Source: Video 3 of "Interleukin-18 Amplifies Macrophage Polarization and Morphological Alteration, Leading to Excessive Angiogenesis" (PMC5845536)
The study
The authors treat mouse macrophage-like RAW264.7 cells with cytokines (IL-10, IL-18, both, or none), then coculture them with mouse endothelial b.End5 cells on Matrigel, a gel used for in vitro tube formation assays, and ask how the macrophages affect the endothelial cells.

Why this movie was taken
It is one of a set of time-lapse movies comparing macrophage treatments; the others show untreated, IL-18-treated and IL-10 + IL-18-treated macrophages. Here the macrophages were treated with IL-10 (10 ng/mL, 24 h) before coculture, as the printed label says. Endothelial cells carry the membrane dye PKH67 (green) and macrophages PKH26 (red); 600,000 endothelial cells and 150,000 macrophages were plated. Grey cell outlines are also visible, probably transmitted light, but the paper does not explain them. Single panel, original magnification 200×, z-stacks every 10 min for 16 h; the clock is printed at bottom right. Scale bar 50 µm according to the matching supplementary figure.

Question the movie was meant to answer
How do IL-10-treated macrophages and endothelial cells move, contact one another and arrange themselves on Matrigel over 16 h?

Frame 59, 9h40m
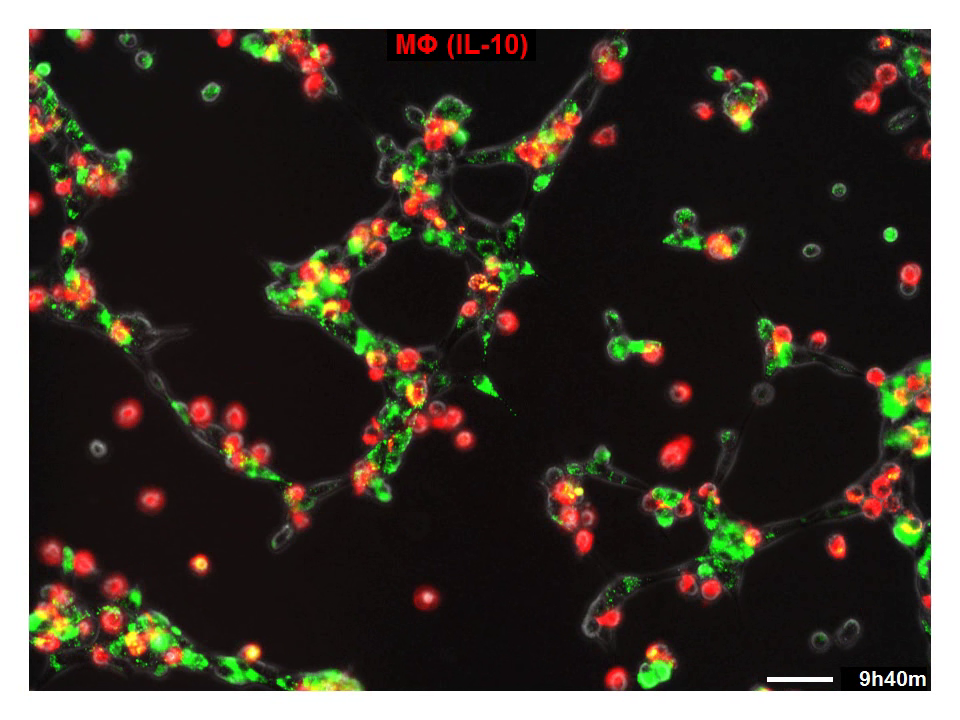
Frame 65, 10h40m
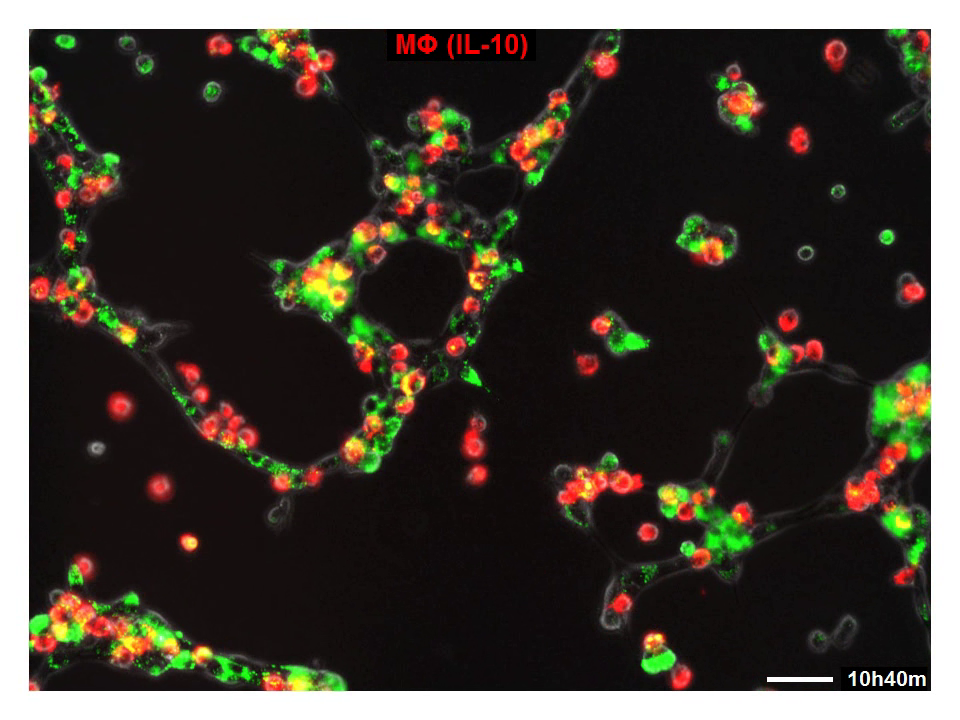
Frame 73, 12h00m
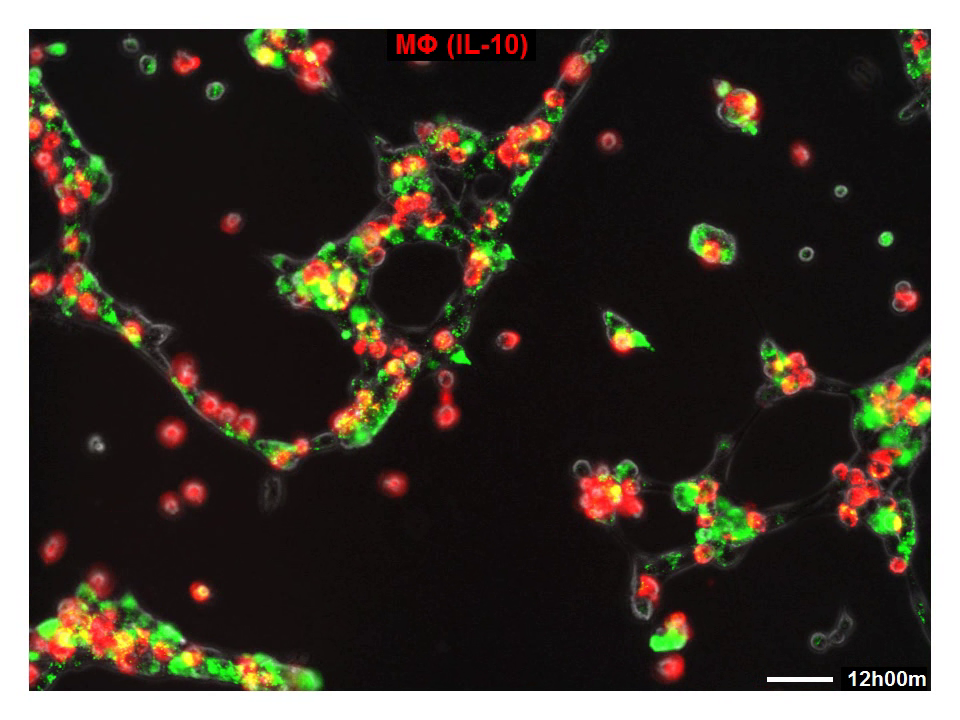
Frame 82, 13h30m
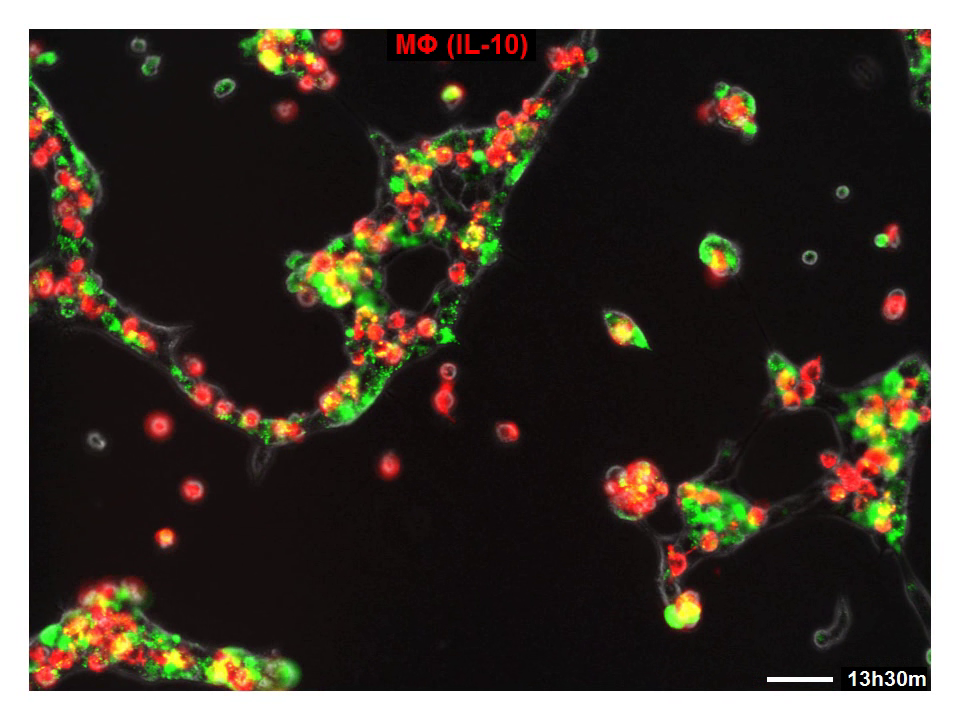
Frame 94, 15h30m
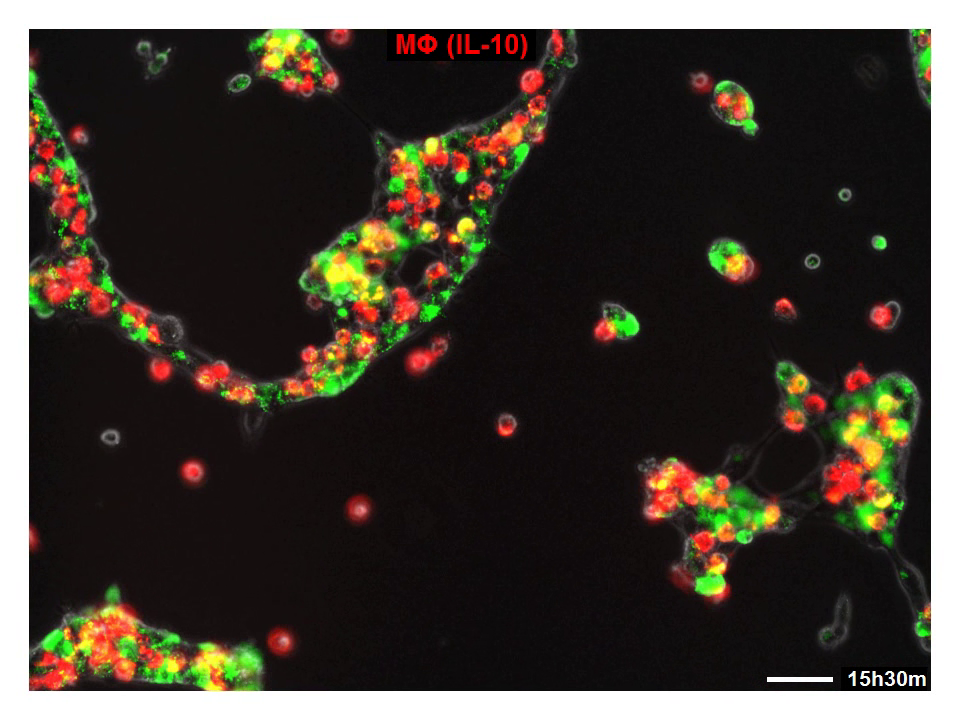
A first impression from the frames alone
Roaming macrophages carry PKH67-positive material across open gel, and one doubly labelled cell reaches the network. Frames: one macrophage keeps a discrete PKH67 body for hours in open gel, where stacking with a neighbour is unlikely. A different doubly labelled round cell approaches the upper margin from about 13h10 and joins it by about 13h50-14h10. Established knowledge: macrophages engulf or nibble cells, and PKH dyes can spread through membrane fragments and vesicles. Inference: macrophages may ferry endothelial material between structures. Inside versus attached remains unresolved.

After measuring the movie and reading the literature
Wandering macrophages carry dye-labelled bodies, without proven delivery
One lone macrophage keeps a small two-colour body on or in it for at least 2 h 40 min, and probably about five hours, while wandering over the gel; similar-looking cells occur in all four treatments, which fits ordinary uptake or sticking of cell debris, and neither of the two cells followed was seen to hand anything over.

The decisive tests are missing: there is no conditioned-medium control, acidification marker or optical section. What follows rests on two cells in one field, plus counts in four fields.

Macrophages are eaters, and in a coculture of red macrophages and green endothelial cells an eater should turn partly yellow. Does this movie show more, namely macrophages ferrying endothelial material between structures?

The observation holds. In the lower left, a round red cell carries a discrete yellow body a few micrometres wide. Automatic detection finds it in 24 of 31 frames, without a gap from 9h20 to 12h00; linking the rest by eye extends this to 8h50-13h50. The linked path is about 450 µm, yet it ends 47 µm from its start. A chance overlap of two independent cells would hardly survive that. Green is strong at the body and low on the opposite side, and ordinary red cells have almost no green, so this is not channel leakage.

Two details weaken the first reading. The body is not purely green: in 6 of 8 measured frames it is also the reddest point compared, in 2 it is not. It may be wrapped in macrophage membrane, lie over it, or be mixed debris. And it moves around the cell, sometimes jutting out as a defocused ring, so it may be stuck outside.

The second cell, at the top, reaches the network at about 13h50-14h10. Its origin is hidden under the printed label. Its green part is about 12 µm, nearly a cell, and it stays a compact yellow cell on the margin to the end. It arrives; it is not seen to deliver. The first carrier leaves the view. Unloading: 0 of 2.

Yellow-positive isolated macrophages make up 1-3% of detections in the first three frames and 11-15% at frames 59-78 in all four treatments, including untreated. The course is uneven, falling to 4% late in the untreated field, and includes repeated sightings and stacked cells. It cannot rank treatments, but nothing here is peculiar to IL-10.

The source paper describes macrophages capturing whole endothelial cells and moving on, and it measures dextran uptake. The passages I read do not mention macrophages with engulfed endothelial label. Elsewhere, macrophages holding endothelial material are established in wounds, RAW264.7 cells take PKH-labelled membrane from targets, and PKH26/PKH67 double positivity is a phagocytosis readout. True delivery is known for zebrafish airinemes.

I conclude that macrophages bearing endothelial dye are real and seen under all four treatments, most likely by debris uptake or attachment. Ferrying is unproven.

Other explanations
1. A small dead cell, dye aggregate or mixed debris stuck to the surface, with both dyes or autofluorescent: about 0.28. For: protrudes, changes side, red as well as green. Against: long retention, often over the cell centre.
2. A separate green cell stacked by chance: under 0.05 for A (shared steps of 10-40 µm in open gel). For B, an attached whole endothelial cell is about 0.3. Stacking does make early yellow cells elsewhere: untreated movie frames 2-6.
3. PKH spread through vesicles or free dye: about 0.05 for A (discrete body, mirror side dark). It may explain many small spots in cords; no conditioned-medium control exists.
4. Bleed-through or display saturation: under 0.03 (red-only cells near zero green).
5. Transfer of endothelial material between cords: about 0.04; 0 of 2 cells unloaded.

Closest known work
Nearest: PMC6028026 (opened): in healing mouse and zebrafish wounds macrophages contain phagocytosed endothelial material (19.3% late in repair; VE-cadherin, fli:GFP). Same: macrophages holding endothelial material around vessels. Differs: in vivo, genetic label, vessel regression. What is left as new here: only that one RAW264.7 cell on Matrigel keeps such a body for hours while away from the cords.
PMC3022012 (opened): RAW264.7 cells take PKH26-labelled membrane from B cells after contact, not through the medium. Differs: needs opsonising antibody; submicron spots.
PMC1863425 (opened): PKH26 dendritic cells become double positive after eating PKH67 dying tumour cells; 4 °C control 6%. Same readout; other cells, flow cytometry.
PMC7479939 (opened): macrophages drag and deposit airineme vesicles in zebrafish; the true ferrying precedent, with deposition observed.
PMC5699187 (search result only): confounders of lipophilic dye uptake.
PMC7612538 (search result only): live tracking of corpse clearance in Drosophila.

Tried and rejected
Nearest-neighbour tracking of carrier A held only for frames 58-69; replaced by automatic listing of isolated double-labelled objects (24 of 31 frames) plus linking by eye. Tracking of cell B was captured by the network except at frames 81-84. An IL-10-specific excess was not apparent, but one field per condition has little power. The pickup was not resolved: yellow-bodied red cells are near the cord by frames 36-45. The red-content comparison was mixed (6 of 8 frames). Bleed-through, image shift and repeated frames rejected.

